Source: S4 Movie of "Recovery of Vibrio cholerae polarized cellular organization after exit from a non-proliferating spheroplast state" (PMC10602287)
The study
The bacterium Vibrio cholerae, normally a curved rod, turns into non-proliferating, cell-wall-deficient spheres (spheroplasts) when incubated with L-arabinose. The authors wash the L-arabinose away and film single cells to study cell shape, cell-wall synthesis, division and chromosome organization afterwards.

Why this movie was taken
It is part of the basic description of what spheroplasts do after L-arabinose removal, with no antibiotic mentioned. The cells are derivatives of strain N16961; the exact strain is not given for this movie. They are in M9 minimal medium at 30°C, as far as the text indicates on an agarose pad. There is a single greyscale panel and no fluorescent marker is shown. According to the methods, each bright-field image is reconstructed by a script from a stack of 32 images taken from 1.6 µm below to 1.6 µm above the focal plane, so grey levels are not those of a raw image. One frame every 5 min, 135 frames (about 11 h). No clock or scale bar is visible in the two frames checked; the pixel size is not given.

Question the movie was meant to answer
How do the shape, surface and number of cells change over time after L-arabinose is removed, if they change?

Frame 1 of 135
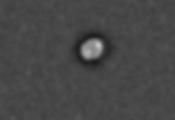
This single *Vibrio cholerae* cell has lost its curved-rod form and sits as a nearly round spheroplast, alone in the field, at the start of recording after L-arabinose removal. In a normal cell, a thin peptidoglycan mesh between the inner and outer membranes holds turgor pressure and keeps the shape. In rod-shaped bacteria generally, MreB-guided synthases insert new wall along the sides, FtsZ directs septum building at mid-cell, and in *V. cholerae* the periplasmic protein CrvA determines the curve (PMC7695739). Without an intact wall, the membranes pull toward a sphere, and the cell has no template telling it where its sides and poles should be.

Wall loss also lets the two membranes part. In antibiotic-induced *V. cholerae* spheres the periplasm collects in one compartment that pushes the cytoplasm aside under a roughly round outer membrane (PMC4401780). The bright body here is therefore probably the cytoplasm, and the broader, shallower shading along one flank may be such a swollen periplasm, although no marker shows it.

The experiment asks whether such a cell can rebuild a wall, recover an axis and divide, or whether it stays inert or lyses. For now its outline is smooth, slightly longer along one diagonal, with no constriction or bleb. Two brighter patches lie toward opposite ends of that axis; they may reflect uneven density in the cytoplasm, but the reconstructed grey levels cannot identify them. One frame cannot show whether the cell is metabolically active or already making wall.

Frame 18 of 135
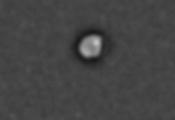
Over about 85 minutes the spheroplast enlarges slightly, by roughly a tenth in projected area, without dividing, and its cytoplasm starts to depart from a smooth curve. From roughly 40 minutes on, one end of the slightly longer axis sharpens into a blunt corner, and the flank beside it flattens. A faint, low-contrast crescent lies outside this flat flank and rounds off the sphere. What flattens is therefore probably the inner membrane facing a swollen periplasm, with the corner near the rim where the two membranes come together. In other recoveries from this study, labelled periplasm fills just such a crescent beside a flattened cytoplasm, and condensed periplasm displaces the cytoplasm in antibiotic-induced *V. cholerae* spheres (PMC4401780). No marker confirms it here, and a patch of new or leftover peptidoglycan could also help to hold the corner.

The brighter spot near that end shifts inward, along the margin and back between time points, so it is not a fixed polar feature, as the first note could suggest. It is probably a dense body or vesicle moving inside the cell. The corner remains when the spot lies away from it, so the spot's brightness does not create the corner.

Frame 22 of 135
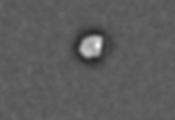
The cytoplasm of the spheroplast becomes slowly more angular without clearly enlarging or dividing. Over these 20 minutes the existing corner sharpens slightly and the flank beside it straightens, ending in a second, blunter corner. The two corners now bracket the faint crescent outside that flank, as they would if they mark the edges of a swollen periplasmic pocket pressing the cytoplasm flat.

Between the second corner and the rounded opposite end, the margin dips slightly, a shallow feature already faintly present at the start and kept in every time point. No crescent or rim is visible outside this dip, so here the whole envelope is probably drawn in. Such a dip is hard to hold under outward turgor; returning wall laid down unevenly would explain it, but outer-membrane stiffness, low turgor or contact with the pad remain possible. It is too shallow and one-sided to call a division furrow.

The bright internal spot lies near the corner until about 95 minutes, then sits farther along the flank, while the corner stays. This supports the earlier view that the spot does not create the corner.

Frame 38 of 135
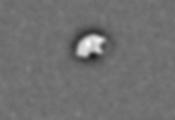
Between about 105 and 185 minutes the spheroplast's cytoplasm changes from an angular sphere into a three-lobed body, and probably begins to wrap around the swollen periplasm. The sharp corner draws out into a point by about 145 minutes, and the flat flank bends inward from about 150-160 minutes to become a notch. A thin, faint rim still bridges the notch from the outside, so it is probably not open to the medium: the outer membrane would span a pocket of periplasm while the cytoplasm advances around it as two lips, the point and a shorter lobe. In other recoveries from this study, a ringed notch of this form is filled by the periplasmic marker.

The older dip deepens into a second notch on the far side of the short lobe. It has no rim and is as dark as the surroundings, so it is probably an indentation of the whole cell. Projected area stays nearly constant from about 130 minutes while the lobe tips move outward, so this is redistribution rather than simple shrinkage. New wall that widens some sites and holds others back could drive both changes, but wall is not visible. The dip may be the start of a furrow, but neither notch crosses the cell and no daughter separates.

The bright spot has moved away from the corner into the cell body, so it does not drive the outgrowth.

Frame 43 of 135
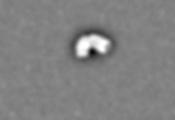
Between 185 and 210 minutes the cytoplasm probably closes around the periplasmic pocket, taking the cell from three lobes to a bent, two-armed form with its first obvious long axis. The rimmed notch fills in gradually as its two lips, the pointed corner and the short lobe, join into one broad end that pushes outward, and the faint crescent outside it disappears. This fits engulfment of the swollen periplasm. In other recoveries from this study, a ringed notch fills in the same way while the periplasmic marker stays at that end for a while, so filling need not mean that the pocket has gone. The end is still slightly hollow. Projected area rises by about a tenth, so growth adds to the change.

The older, open dip does the opposite and cuts deeper, thinning the bridge between the arms. From about 205 minutes, the smooth outer arch also gains a faint dent roughly opposite it. Inward growth from both sides makes a division furrow more plausible than before, but a stiff inner flank that lags behind the growing arch would also bend the cell. The arms remain broadly joined.

The bright spot loses its separate identity as both arms brighten, so it marks no stable structure.

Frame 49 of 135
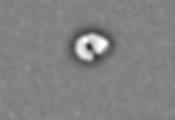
Between 210 and 240 minutes, the cell elongates mainly at one arm, curling from a bent body into an almost closed C. The rounded arm lengthens steadily and sweeps toward the other, so the open notch becomes a small pocket with a narrow mouth. The arm keeps a fairly even width, as if sidewall growth is regaining rod-like control, probably through MreB-guided synthesis. The other arm grows little, but its hollow end fills and tapers to a point.

Such tight bending probably means that the outer flank gains more wall than the inner one. CrvA could contribute, but a stiff inner patch left from the spheroplast would do the same.

The bridge beside the pocket thins somewhat, but the opposing dent fades within about 10 minutes, which weakens the earlier furrow reading. The pocket is probably enclosed medium, not a vacuole, because its path to the outside can be followed as it narrows. The arms nearly touch by 235–240 minutes, but blur prevents telling contact from a small gap, and no division is visible.

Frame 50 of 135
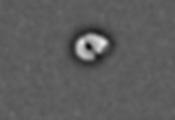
The cell holds its closed-C form over these 5 minutes, with at most a slight further advance of the rounded arm's tip toward the other arm. The mouth of the pocket looks a little narrower, while the pocket stays open and distinct, perhaps slightly longer. This fits continued slow elongation of that arm along its curved path, probably by sidewall insertion, but one 5-minute step is too short to measure a growth rate. The pointed arm hardly moves.

The arms do not visibly fuse: a faint darker line still marks the mouth, although contact between their surfaces is possible. Even if they touch, each would keep its own outer membrane, so touching need not join their contents. The bridge beside the pocket neither thins nor splits, giving no new support for a division furrow. The cell and background dim together, so the lower brightness does not indicate leakage or lysis.

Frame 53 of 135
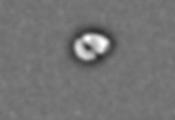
The cell now probably begins to divide at the bridge between its two arms. The outer flank there is only slightly angled at 245 minutes, then indents steadily into a clear notch by 255–260 minutes, facing the inner end of the pocket. Because the bridge narrows from both sides and keeps deepening, unlike the dent that faded earlier, this revives the division-furrow reading. In rod-shaped bacteria generally, an FtsZ ring directs septal peptidoglycan synthesis while the Tol-Pal system draws in the outer membrane; such machinery probably acts here, though it is not visible.

The future daughters would be unequal in shape: one slender and curved, the other broader and tapered, so division may be returning before regular shape does. Arms growing against each other could also kink the bridge, but the pocket does not widen as that hinge would predict. A faint connection seems to remain, so separation is not established.

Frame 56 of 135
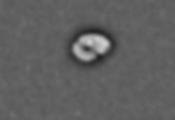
Over these 15 minutes the cell keeps growing while its putative division site persists, but separation is still not established. The broader arm extends beside the bridge: its shoulder pushes outward over the end of the slender arm, so the notch moves with it and the whole body lengthens by about 6-7%. Probably turgor is stretching newly inserted sidewall, or the two halves are starting to slide and pivot at a thinned junction.

The notch does not clearly deepen, but a dimmer band still runs from it to the pocket. Its persistence for about 20 minutes, unlike the earlier transient dent, fits a septum in progress. The pocket also turns slightly, so a mechanical kink at the bridge remains possible. Blur cannot show whether the cytoplasm is already split in two.

The bright spot in the broader arm shifts from near the bridge to the pocket-side margin, so it probably does not mark the septum.

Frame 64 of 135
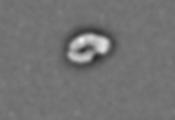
The cell is becoming two elongated bodies lying side by side, probably as a septum divides the bridge, but complete separation is not established. Between 275 and 315 minutes the broader arm lengthens into a curved rod while the slender one straightens. From about 290 minutes the pocket stretches from a rounded gap into a slit aimed at the bridge notch, and a dim band joins the two. This favours a thinning, partly split junction over a simple kink.

The slender arm's free end also draws back from the tip of the broader arm, widening the outer wedge between them. Sidewall growth in both halves could drive this sliding and pivoting about the junction, with agar confining them. The remaining contact near the slender tip could be touching surfaces rather than continuous cytoplasm.

By 310–315 minutes the longer arm bends more sharply near its blunt end, with a faint dent in its outer flank. This could be uneven wall growth or an early constriction, but it is too shallow and recent to call a second division site.

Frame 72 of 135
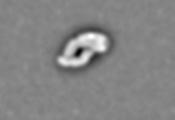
The two halves keep growing and sliding past each other, probably about a nearly or fully divided bridge. Over these 40 minutes the whole body lengthens by nearly a quarter. At the former bridge, the slender half pushes steadily outward as a distinct blunt end, while the broader half now meets its side. An exposed end here is what a new pole made by a septum would look like, so it strengthens the division reading. A side branch growing from an undivided cell could look similar.

The slender half's other end now runs into the underside of the broader body with no visible gap, so contact, overlap or continuous cytoplasm cannot be told apart, and two free cells are not established.

The broader half's blunt end widens and squares off, suggesting that width control remains poor. The earlier outer dent flattens and, by 350 minutes, bulges outward, so it was not a second division site. A new step appears where the narrow part meets the swollen end; it probably marks uneven wall growth. The bright spot shifts into the swollen part.

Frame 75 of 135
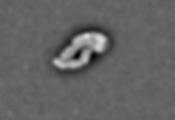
Over these 15 minutes the joined pair keeps elongating, by roughly a tenth, and the broader half's outer step deepens steadily into a sharp notch. Its narrow part straightens and swings outward toward the slender half's new end, while the swollen part overhangs it more. I attributed that step to uneven wall growth, but its deepening now makes a second division site plausible. Without a matching inward dent on the pocket side or a clear dim band across the body, bending at the junction between narrow and wide regions explains it about as well.

The slender half's exposed end pushes farther out, while its other end stays against the broader body and turns more upright, sharpening the bend into an elbow. A rod elongating with its tip held would probably buckle this way. Whether adhesion, pressure or continuous envelope holds that tip cannot be resolved, so no free daughter is established.

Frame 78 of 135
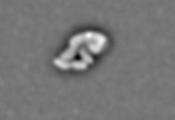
The slender half has very probably divided at its elbow, the clearest sign yet that this recovering cell can complete a septum. At 375 minutes a small outer notch marks the bend; by 380–385 minutes the upright piece has swung to the opposite tilt and slid past its partner, so each shows its own blunt end. Two poles displaced this way fit daughter walls coming apart under growth pressure better than a bent, continuous rod. My earlier buckling explanation therefore now looks incomplete: the elbow was probably a septum acting as a hinge. The ends still touch, and an envelope link too thin to resolve is possible.

The upright piece's other end thins beneath the broader body, with a dim band between them, which favours contact or overlap over shared cytoplasm. The remaining slender part pinches slightly midway, possibly the next division site.

The broader body's shoulder projects farther and its swollen end curls inward. Its outer notch persists without cutting across, so division there remains unproven.

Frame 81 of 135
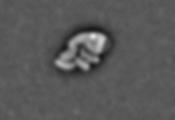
The slender half has probably divided again, at the midway pinch noted at 385 minutes, while its elbow daughter now looks like a separate cell. The pinch deepens through 390-395 minutes; by 400 minutes the inner piece has swung round so that its end abuts its sister's flank. A continuous rod could not easily turn this sharply over so thin a join, so a septum has probably split there, although a thin envelope link may remain.

The elbow ends part quickly between 395 and 400 minutes, leaving a clear gap between two short, nearly parallel rods. This strengthens the division reading and makes a lasting link at the elbow unlikely. Growth pressure on hinged poles, with agar and neighbours blocking the way, would probably drive such snapping and side-by-side packing.

The broader body's swollen end stays wide, so width control still lags behind division. By 400 minutes its outer face has flattened, with a faint, shallow crescent outside it, much as the early spheroplast's flank looked. A remaining pocket of swollen periplasm would explain this, but a tilt of that end could too. The body's outer notch sharpens, but the body appears continuous there, leaving division unproven.

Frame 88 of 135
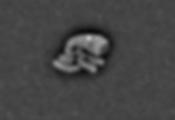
The slender lineage is now mainly growing as narrow rods, with no newly proven separation between 400 and 435 minutes. The outer sister lengthens by roughly a third and keeps a nearly even width and a smooth curve, the closest approach yet to normal *V. cholerae* shape. MreB-guided sidewall insertion probably drives this, and CrvA may bias the curve, although crowding could bend the rod as well.

The two short rods also extend outward, staying parallel. From about 425 minutes the elbow daughter pulls clear of the broader body as a gap opens, and its inner part stands upright at an angle to the rest. This could be another division or buckling of a rod whose inner end is blocked; the join is too blurred to tell, and overlap in depth is possible.

The broader body's swollen end stays wide. Its bright part advances over the upper stretch of the flattened face, leaving a dim, faintly rimmed corner beside the rods by 425-435 minutes, as if cytoplasm were again creeping around a periplasmic pocket; a tilted margin remains possible. Its outer notch persists below a more upright neck without visible separation. Cell shape is therefore recovering unevenly among descendants of one spheroplast.

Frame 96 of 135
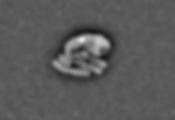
The slender lineage keeps growing as narrow rods, and the elbow daughter has probably divided again. Its upright inner piece swings down between 435 and about 450 minutes to lie along the inner side of the broader body, then stays there as a distinct short rod. A buckled but continuous rod would not easily reorient one end so far, so division now looks likelier than the buckling I had left open, although blur still hides the join.

The outer sister lengthens by roughly a third and straightens as its free end slides under the neighbouring short rod. Its width stays even, which fits sidewall insertion under restored rod control. The loss of curve suggests that crowding helped bend it earlier. The rods increasingly fill the pocket, so the cluster grows more inside than outside.

The broader body's swollen end turns angular and remains wide. From about 455 minutes a dimmer zone separates it from the bright spot, which shifts toward the narrow part. Without a matching constriction on the outer margin, this zone could be uneven density or depth rather than a septum.

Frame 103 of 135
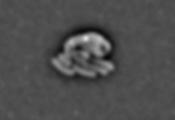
The outer sister has very probably divided near its middle, about 80 minutes after it probably split from its own sister. A thin break appears across the smooth rod at 480 minutes, and by 485-490 minutes the two halves kink apart there. By 500-510 minutes the inner half's new end has slipped behind its partner's, so the two lie staggered. The constriction precedes the kink and lies near mid-length, which fits an FtsZ-guided septum better than buckling. Both daughters are narrow and similar in length, so this branch now probably couples rod growth to medial division.

The short rods keep extending outward and fill the remaining gaps, as confined growth would.

The broader body remains wide. The dim corner of its swollen end becomes a cupped, rimmed hollow by about 500 minutes and persists. It resembles the ringed notch of the early spheroplast, and in another recovery from this study a wide branch keeps labelled periplasm at such an end, so swollen periplasm is now the likelier reading; medium under a curling margin or a vacuole remains possible. The bright spot drifts back toward this end, and a faint outer dent forms beside it, too shallow to call a septum.

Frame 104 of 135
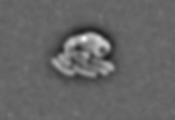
The cluster changes little over these 5 minutes, which is expected when rods lengthen slowly and one interval is short. The two daughters of the outer sister keep their staggered positions and distinct ends, so their offset has now outlasted several time points. This fits a completed septum better than a rod briefly bent by its neighbours. No new division appears among the short rods. The dark gap between their inner ends and the broader body looks slightly smaller, probably because the rods are growing into it, although the cells and background brighten together and could soften that gap.

In the broader body, the hollow at the swollen end becomes rounder and stays rimmed. A periplasmic pocket rounding up under the outer membrane would look like this, and so would a margin curling around medium; the rim is weakest on the side facing the rods and does not decide between them. The bright spot shifts slightly back toward the narrow part, so its drift toward the swollen end was not sustained. The faint outer dent does not deepen, giving no new support for a septum there.

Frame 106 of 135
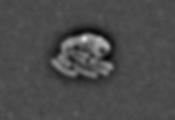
The narrow rods keep growing inside a crowded cluster, and between 515 and 525 minutes their pressure probably begins to push the broader body outward. Its narrow part's shoulder moves away from the rods while its swollen end stays in place, as would happen if rods were wedging into the inner gap. Growth of that shoulder itself could look the same.

The inner rods also rearrange. A bright piece appears by 520 minutes where there was a dark gap, and by 525 minutes a narrow dark break sets it apart from the rod beside it. This could be a new daughter, or a neighbour's inner end extending or rising into focus, so division is not established. One daughter of the outer sister lengthens by roughly a tenth, its inner end advancing while its outer end stays put, which fits continued sidewall insertion.

The hollow at the swollen end persists, but its rim thins on the side facing the rods by 525 minutes, and no septum crosses the broader body.

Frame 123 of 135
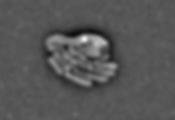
The descendants keep dividing, while the broader body grows mainly from its narrow part. Between 525 and 570 minutes the outermost rod lengthens as a smooth, narrow cell; by 580 minutes a thin break crosses it near mid-length, and by 595-610 minutes its halves lie staggered. It has very probably divided, roughly 95 minutes after its probable birth, suggesting that this branch repeatedly couples sidewall growth to medial septation.

The broader body's narrow part extends steadily into a hooked, fairly even-width arm, and the outer flank beside it turns concave. Rod-like wall growth probably explains this better than pushing alone, though crowding may help swing the arm outward. The swollen end stays wide, with no septum separating them; the bright spot sits near the junction.

The hollow loses its rim at about 530-540 minutes and becomes an open, dark notch. If it held swollen periplasm, the pocket has ruptured, been released or been taken up elsewhere; if it was medium under a curling margin, that margin has drawn back. The frames cannot separate these, so opening does not settle what the hollow contained. Dim material enters that gap from about 575 minutes; whether it is a rod or membrane is unclear.

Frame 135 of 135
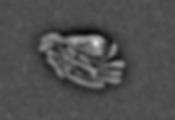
The descendants are still growing at the end, and the dim material beside the swollen end is now best read as a rod, resolving my uncertainty about membrane. It emerges by 630-640 minutes and extends outward as a slender cell, so the gap there is now open to the outside, although this does not tell what the earlier hollow held. Neighbouring tips fan into three distinct ends, and the outermost rods lengthen by roughly a third at even width, fitting sidewall insertion. Gentle curvature returns in one, through CrvA or crowding.

The broader body stays wide, but its swollen end squares off and its outer flank straightens. Its bright spot moves from the junction into that end by 640 minutes, so it marks no fixed site. The hooked arm curls further and its tip looks split by 660-670 minutes, perhaps by division or an overlapping rod; its narrow neck shows no proven septum.

Over 11 hours, one spheroplast thus yields a crowded cluster of mostly narrow, probably dividing rods, while one branch remains misshapen. Overlap prevents an exact count.

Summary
A *Vibrio cholerae* spheroplast has no wall template, so recovery means rebuilding a load-bearing wall, choosing an axis and placing septa. It probably also has to deal with a swollen periplasm: a faint crescent lies beside the bright cytoplasm here, and in antibiotic-induced spheres the periplasm condenses into one compartment that displaces the cytoplasm (PMC4401780). This cell stayed compact for about 100 minutes, enlarging by roughly a tenth and becoming slightly angular where it faced that crescent. Between about 150 and 210 minutes the flat face became a rimmed notch, then filled in, as if the cytoplasm engulfed the pocket. A second, open notch meanwhile bent the cell, which by 240 minutes had elongated into a closed C. A notch at the bridge between its arms appeared by 255-260 minutes, and the two halves later slid past each other, so the bridge probably divided. Clearer separations followed in the slender half from about 380-400 minutes. Its descendants grew at nearly even width, and one branch divided near mid-length at about 480 and 580 minutes. Turgor acting on new peptidoglycan, with MreB-guided elongation and FtsZ-guided septation, probably drove this, but neither wall nor proteins were labelled. The other half grew a hooked arm yet kept a wide end. By 670 minutes one spheroplast had become a crowded cluster of mostly narrow rods.

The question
The movie answers the question partly: clearly for shape and proliferation, less so for surface and number. Shape passes from near-sphere (frame 1) through angular and lobed forms (frames 22-38) to a closed C (frame 49), two joined bodies (frame 72) and mostly narrow rods (frames 96-135). The surface, seen only as an outline, goes from smooth to cornered and notched, then smooth again on the narrow rods; the wide branch stays irregular. The corners and first notch probably belong to the cytoplasm's face toward a swollen periplasm, bridged by a thin outer rim (frames 31-40), and not to the outer surface. The bright projected area grows roughly five-fold overall, but true surface area cannot be measured. Cell number rises from one to many, best supported at frames 78-81, 103 and 123, but overlap prevents an exact count. One cell cannot show how typical this is.

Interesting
1. Width recovers unequally: narrow rods arise from one half, while the other keeps a wide end to frame 135. That end shows a dim, rimmed hollow around frames 96-105 that may be leftover swollen periplasm, and in another recovery from this study a wide branch keeps labelled periplasm at its end. Incomplete engulfment might leave that region without a close-fitting envelope to guide wall synthesis. The difference is clear; the cause is a guess. Periplasmic and wall labels together in many lineages would test it.

2. Shape change starts where the cytoplasm faces the faint crescent: a flat flank, then a rimmed notch between two lips, then closure (frames 12-43). The match to recoveries with a labelled periplasm is close, so I am fairly confident of engulfment here, but less of what drives it; growing wall or membrane pulling the lips forward are both possible. Time-lapse wall labelling with a periplasmic marker should show whether synthesis leads the lips.

3. A bright spot recurs in the wide branch and moves between its narrow part and swollen end. Similar spots in other recoveries lie away from the labelled periplasm, so it is probably something in the cytoplasm, such as a dense inclusion or nucleoid-related body, or merely thickness. I am unsure, since its identity was lost around frame 43. DNA and membrane dyes with three-dimensional imaging would discriminate.

